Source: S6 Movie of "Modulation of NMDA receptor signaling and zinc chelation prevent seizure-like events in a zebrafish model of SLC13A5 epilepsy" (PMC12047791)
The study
SLC13A5 is a citrate transporter of the plasma membrane; mutations in it cause an infantile epilepsy in people. The authors made zebrafish with loss-of-function mutations in both fish copies of the gene, slc13a5a and slc13a5b, and examine their brain and behaviour.

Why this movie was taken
It is part of a set comparing calcium activity in neurons of wild-type and mutant larvae in different brain regions. This one shows the hindbrain of a living, untreated double mutant (5a-/-;5b-/-) at 3 days post fertilization; a separate movie shows a wild-type hindbrain. Neurons express the calcium sensor H2B-GCaMP6s, a histone fusion that sits in the nucleus, under the elavl3 promoter (green, brighter when calcium rises). The larva was immobilized with α-bungarotoxin and tricaine and embedded in agarose. Single panel, single confocal plane, 10X objective. Recordings were made at 9.6 frames per second for about 5 min; the file has 360 frames and the caption says 1,000 fps (probably playback), so the real time between frames is unsure. No clock or scale bar is visible in the frames supplied.

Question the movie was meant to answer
What calcium activity do hindbrain neurons of the double mutant show over time, and how does it compare with wild type?

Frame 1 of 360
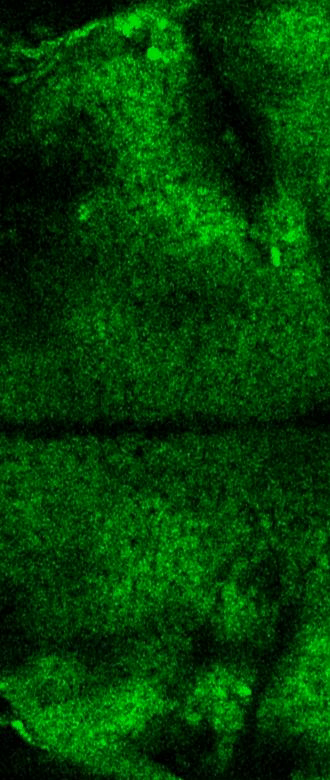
This is the hindbrain of a living double-mutant larva, its two halves meeting at the dark midline, where few labelled nuclei lie. Hindbrain neurons form circuits for movement, posture and breathing-related rhythms. When they fire, calcium enters through voltage-gated channels and spreads into the nucleus, where H2B-GCaMP6s brightens; the nuclear signal lags and smooths the spikes, so it reports bursts better than single action potentials. SLC13A5 normally imports citrate with sodium, feeding metabolism and the synthesis of transmitters and lipids. Without it, citrate may build up outside cells and bind zinc or calcium, which could release NMDA receptors from zinc block; this is one proposed route to hyperexcitability. The recording tests whether these neurons fire abnormally without any added convulsant. α-Bungarotoxin blocks the neuromuscular junction, but tricaine blocks sodium channels and could dampen firing.

At this moment most neurons on both sides give a dim, grainy signal, with no hemisphere-wide surge. A few nuclei stand out, clustered near the lateral margins, and one elongated nucleus is bright beside the medial end of an oblique cleft. They may be active, or simply carry more sensor or sit better in focus; only change over time can separate these.

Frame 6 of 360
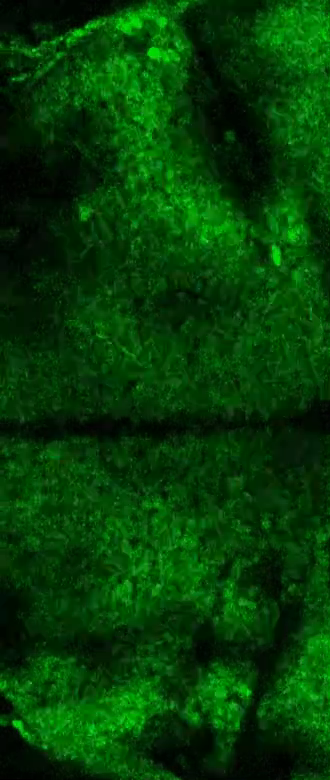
Most hindbrain neurons stay at their starting calcium level over this short interval, and neither half shows a surge. The one visible change is probably the start of calcium clearance in a compact nucleus beside the opposite oblique cleft, which is among the brightest at frame 1 and already weaker by frame 6. The brightest nucleus near the outer end of the first cleft stays high, as do the elongated nucleus and the cluster at the lateral margin. The dimmer grain of the surrounding tissue alternates between neighbouring frames and so reflects video compression rather than falling calcium.

A nucleus that starts bright and fades suggests that some of these neurons had fired just before or at the start of recording; the steady ones may be firing, rich in sensor or well focused. Five frame steps cover about half a second if every recorded frame was kept, or about four seconds if 360 frames span the full five minutes. Nuclear calcium signals typically take seconds to decay, so a recent burst or sustained firing could still look flat. The elongated nucleus also sits close to the brightest level the video shows, so modest calcium changes in it would be hidden. Quiet here says little yet about whether the mutant circuit is hyperexcitable.

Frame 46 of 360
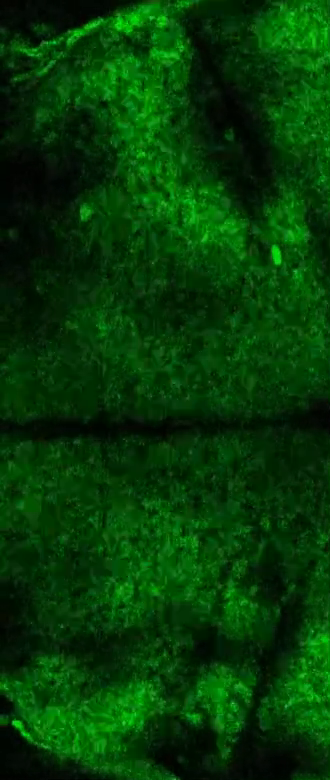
Two neurons, one on each side, lose nuclear calcium signal over this interval, while the tissue around them dims only slightly, as bleaching would do. The nucleus beside the opposite cleft falls fast and reaches its surroundings by about frame 16. The compact nucleus near the outer end of the first cleft holds until about frame 9, then weakens slowly and barely stands out by 46. This is what pumps and exchangers clearing calcium after firing would produce. Its immediate neighbours and the margin nuclei keep their places and stay bright, so a tissue shift is unlikely to explain the loss, although the video ceiling may hide when its decline really began. A third neuron, more medial and farther from the cleft, brightens weakly from about frame 20 to 40, perhaps from modest firing.

The different decay times suggest that the first-cleft neuron kept firing at a falling rate, while the opposite one simply stopped. The elongated nucleus stays bright over 40 frame steps (about 4 s at full rate, or 33 s if the file spans five minutes), so it does not follow the decay of a single brief burst, but it is too close to the video ceiling to exclude changing activity. No hemisphere-wide surge appears, so this stretch shows no synchronous, seizure-like discharge.

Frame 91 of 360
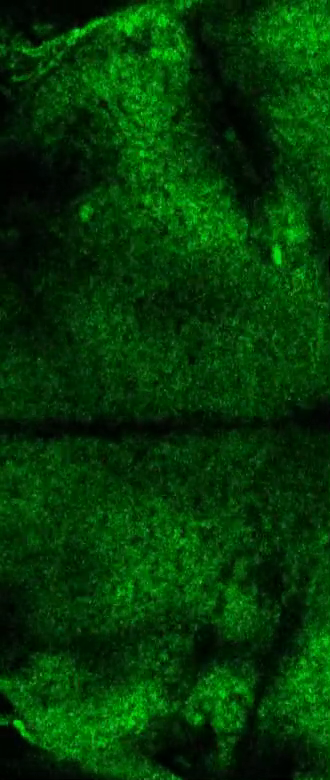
The neuron near the outer end of the first cleft fires again. Its nucleus finishes fading by about frame 55, brightens from about 58 to 64, and stays moderately bright with a second small peak near 85 before starting to fall at 91. This is the same nucleus that was bright at the start, so spikes have probably reopened its voltage-gated calcium channels, at a lower rate than before. The two weak peaks suggest two bursts close together, before calcium had cleared.

A second neuron, in the tissue on the other side of that cleft, flashes once around frames 75 to 81. That tissue may already be midbrain rather than hindbrain. Its signal halves in about three frames: roughly 0.3 s at full rate or 2.5 s if the file spans five minutes. In cultured neurons a related nuclear GCaMP takes about 2 s to halve (PMC4244806), so the longer estimate fits better.

Both events are confined to single nuclei, with no recruitment of neighbours or of the opposite half. The elongated nucleus stays bright for 90 frame steps without falling to baseline. High sensor content, condensed chromatin (as in a dying cell) or sustained calcium are all possible, because its signal lies near the video ceiling. Sparse firing here does not exclude hyperexcitability elsewhere or in other planes.

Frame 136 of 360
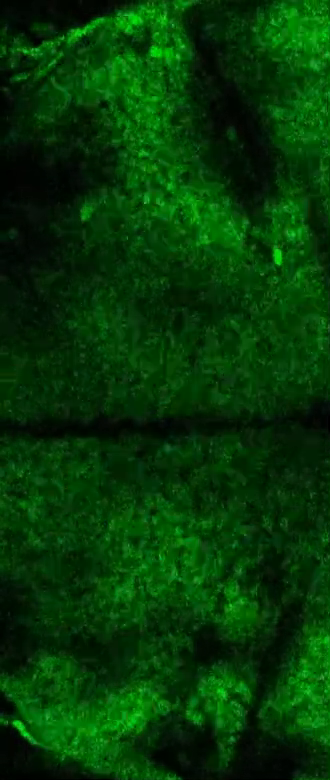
The neuron near the outer end of the first cleft finishes one active period and then fires a much stronger burst. Its nucleus falls to the surrounding level by about frame 97 and stays there to 115, then climbs within about ten frames to a peak near 129 and is only slightly weaker at 136. Spikes would open voltage-gated calcium channels, and H2B-GCaMP6s stays bright for some time as nuclear calcium clears slowly. This is one nucleus, the same one that was bright at the start and again around frames 60 to 90. The nuclei at the nearby margin do not rise and fall with it, which makes calcium entry more likely than tissue movement or a focus shift.

The silent gap between two active periods means this neuron fires intermittently: it probably has its own bursting tendency or receives intermittent input. The burst does not visibly recruit the rest of that half or the opposite side, so it is not a synchronous discharge. Such single-cell firing could be normal, and needs comparison with wild type.

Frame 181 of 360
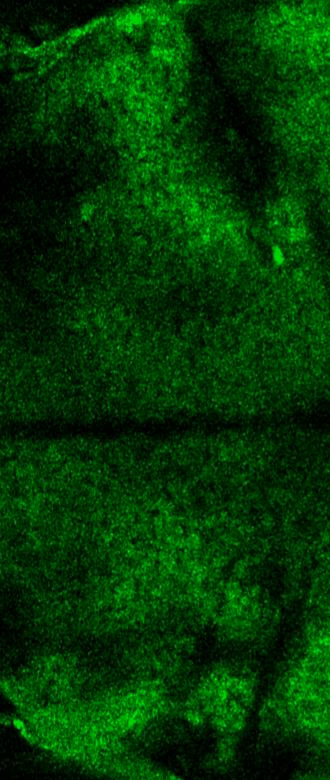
Three neurons fire in turn rather than together. The cleft-end neuron clears its calcium and returns to the surrounding level by about frame 151. A second neuron in the same half, more medial and farther from the cleft, fires meanwhile: its nucleus rises from about 143, peaks near 153, is half-way down by 165 and is almost back to its surroundings by 177 to 181. A third, in the tissue beyond the cleft, brightens around 157 to 165. The cleft-end neuron then fires again, rising from about 160, staying high from 166 to 178 and falling at 181. Fast rises and slower falls are what spike-driven calcium entry followed by clearance would produce, and neighbouring nuclei hold steady, which argues against tissue movement.

The second neuron peaks while the cleft-end neuron is silent, so the two are not driven by one common discharge. Firing looks sparse and asynchronous, with no visible spread across that half or to the other side. The second neuron's fall takes about ten frames to halve, which fits slow nuclear GCaMP6s better if each frame step is closer to a second than a tenth. Whether this rate exceeds wild type cannot be judged here.

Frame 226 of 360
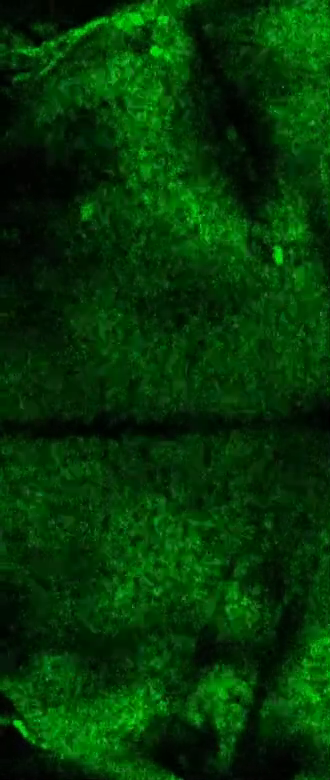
The hindbrain is mostly quiet for this interval, and at its end the cleft-end neuron begins another strong burst. After its last active period, that neuron's nucleus returns to near the surrounding level by about frame 190, shows only a small bump near 199, and reaches its floor around 214 to 217. It then rises steeply from about 220 and is clearly bright at 226. The nuclei along the lateral margin stay as they were, so calcium entry during firing is more likely than tissue movement or smoothing by compression. The medial neuron that fired around 153 gives only a weak bump near 205.

This is the same nucleus that was active around frames 130 and 175, so one neuron is firing repeatedly, with silent gaps between bursts. The last three rises follow each other by roughly 45 to 60 frames (about 5 or 6 s at full rate, or 40 to 50 s if the file spans five minutes). A slow, roughly regular cycle like this could come from intrinsic membrane properties or from a periodic input; the movie cannot say which. The opposite half changes only in grain, and no surge crosses the midline, so activity remains local.

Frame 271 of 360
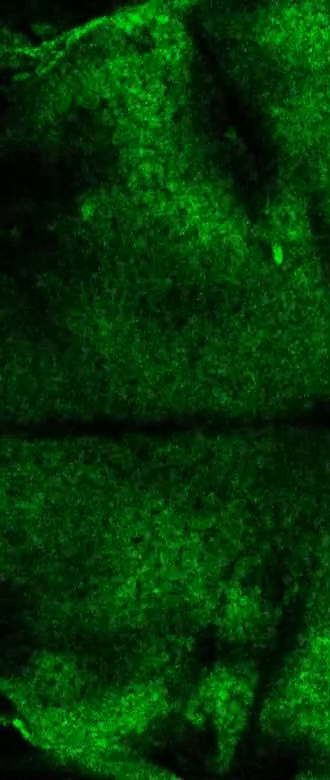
The cleft-end neuron completes its burst and clears its calcium. Its nucleus peaks at about frame 229 to 232, declines steadily rather than holding a plateau, is half-way down by about 251 and reaches the surrounding level by 268 to 271. Firing probably slowed gradually, letting pumps and exchangers empty the cytoplasm and then, with a lag, the nucleus. The decline is much slower than after its burst at 130, which took about ten frames to halve, so spiking probably tailed off instead of stopping at once. The nuclei at the nearby margin do not dim with it, which argues against a focus change.

A single neuron in the tissue beyond the same cleft flashes at about frames 257 to 263 and is gone by 268. It is small, round and isolated, as one nucleus should be, and close to where other brief flashes occurred around 78 and 161. Several neurons there may fire occasionally, each for a short time.

The two events barely overlap and the opposite half varies only in grain, so this activity again shows no visible spread or synchrony across the midline. The elongated nucleus remains bright, still too near the video ceiling to read its calcium.

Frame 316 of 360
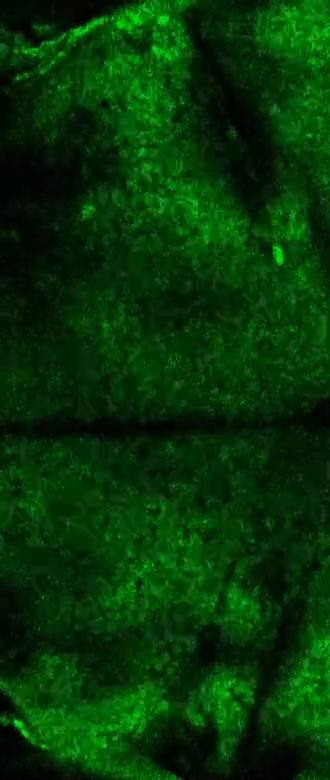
The cleft-end neuron fires a further, weaker burst. Its nucleus is at its floor around frame 280, rises between 283 and 292 to a little over half the height of the previous burst, stays near that level to about 313 and has begun to fall at 316. The long, low elevation suggests sustained firing at a modest rate rather than one brisk train. It occupies the same place as before, so this is the same neuron. The video ceiling clipped its earlier bursts but not this one, so the real difference in strength may be larger.

The medial neuron that fired strongly around 153 also brightens weakly from about 281 to 305 and is back near its surroundings by 313. The two rises overlap this time, which could reflect shared input or chance, since their earlier bursts fell at different times.

Neither half of the hindbrain shows a surge or a wave of recruitment. In the opposite half the grain coarsens and smooths between frames, but no nucleus clearly rises and then decays, so the softer look at 316 reflects compression rather than lost calcium.

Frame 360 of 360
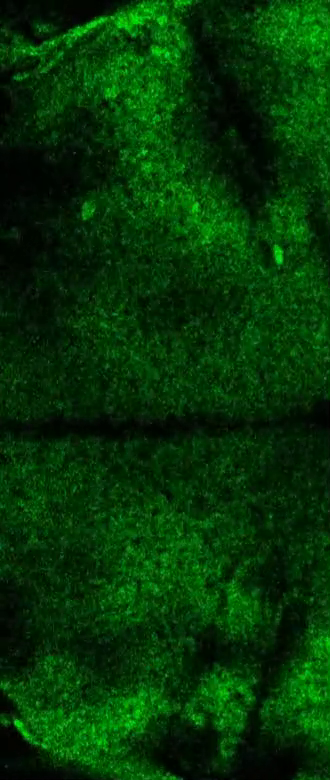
Several neurons are active as the recording ends, in both halves but only as single cells. The cleft-end neuron clears the calcium of its last weak burst by about frame 337. A neuron beyond the cleft flashes alone at about 328 to 337. Then three nuclei brighten close together: one beyond the opposite cleft, from about 343, peaking near 352 and falling by 357; the medial neuron that fired around 153, from about 345; and the cleft-end neuron, from about 346. The last two are still bright at 360, so their decay is not seen.

These three onsets lie within about five frames (half a second, or 4 s if the file spans five minutes) and include both sides. They may reflect a shared input reaching a few neurons, or coincidence, since the cleft-end neuron fires often and the three fired at other times separately. The bulk of the tissue does not rise with them, so this is no hemisphere-wide discharge.

The elongated nucleus remains bright to the end but near the video ceiling, and an oval nucleus in the same half fades slowly without a transient, as bleaching would produce.

Over the whole movie, this mutant hindbrain shows sparse, brief activity of single neurons, a few of them repeating, rather than seizure-like synchrony. Tricaine may mask some activity, and only wild-type recordings can show whether the rate is abnormal.

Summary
When hindbrain neurons fire, calcium enters through voltage-gated channels and reaches the nucleus, where H2B-GCaMP6s brightens; pumps and exchangers then clear it. In this double mutant, most neurons stayed near baseline while the whole field dimmed slowly by about 17%, as bleaching would do. One neuron near the outer end of an oblique cleft was active again and again: bright at the start and faded by about frame 55, weakly active from 60 to 90, then bursting with peaks near 130, 175 and 230, weakly active from 290 to 315, and rising again from 346. A more medial neuron in the same half fired near 153 and again from 345. Beside the opposite cleft, one nucleus was bright at frame 1 and faded by 16. Brief single-cell flashes came from tissue beyond the clefts, possibly midbrain, at about 78, 161, 259, 332 and, on the opposite side, 352. No wave crossed the midline.

Each frame step is about 0.1 s if every recorded frame was kept, or 0.8 s if the file spans five minutes. The briefest flashes halve in about 2.5 to 3 frames, so about 0.3 s or 2 to 2.7 s. A nuclear GCaMP3 in cultured neurons halves in about 2 s (PMC4244806), which favours the longer estimate.

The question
The movie shows sparse, mostly asynchronous transients in single neurons without added convulsant, several of them repeating, and no hemisphere-wide or bilateral surge. The companion wild-type hindbrain movie also contains single-neuron transients, one site firing three times. With one detection rule for both movies, the mutant gave 14 events (three already under way at the start) at nine sites and the wild type 8 at six. Five of the mutant's events came from the one repeating neuron, its field held about a third more tissue, and a looser rule gave 17 against 14. The direction agrees with the authors' caption of fewer events in wild type, but one larva and one plane per genotype cannot establish it. Tricaine is present; in wild-type larvae it quietened the forebrain strongly but the hindbrain only mildly (PMC11458748), so it need not have silenced this region. Single-nucleus traces from several larvae of each genotype are needed.

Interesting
1. One neuron fired repeatedly, its last five peaks roughly 45 to 70 frames apart (about 40 to 60 s on the longer estimate). It may burst intrinsically or follow a slow periodic input. Neighbouring nuclei did not rise and fall with it and the tissue drifted by only about a tenth of a nucleus, so focus change is unlikely. Confidence is high for recurrence in the same cell, low for cause. Electrical recording from it, or blocking synaptic input, would test this.

2. The elongated nucleus beside the cleft stayed bright throughout, but it lies close to the brightest level the video shows, so its steadiness does not prove steady calcium. It could be a high expresser, a neuron with raised calcium, or a dying cell with condensed chromatin. Confidence is high for persistence, low for cause. The unclipped recording, a calcium-insensitive nuclear label and caspase-3 staining would help; persistent bright nuclei also occur in the wild-type movie.

3. Both a cleft-end neuron and one on the opposite side were bright at frame 1 and then faded, the opposite one within 16 frames and never again active. The start of laser scanning may have driven them through a light response, though the repeated later firing of the first shows that it needs no such trigger. Confidence is low. Repeated laser onsets, eyeless larvae and two-photon imaging would test it.

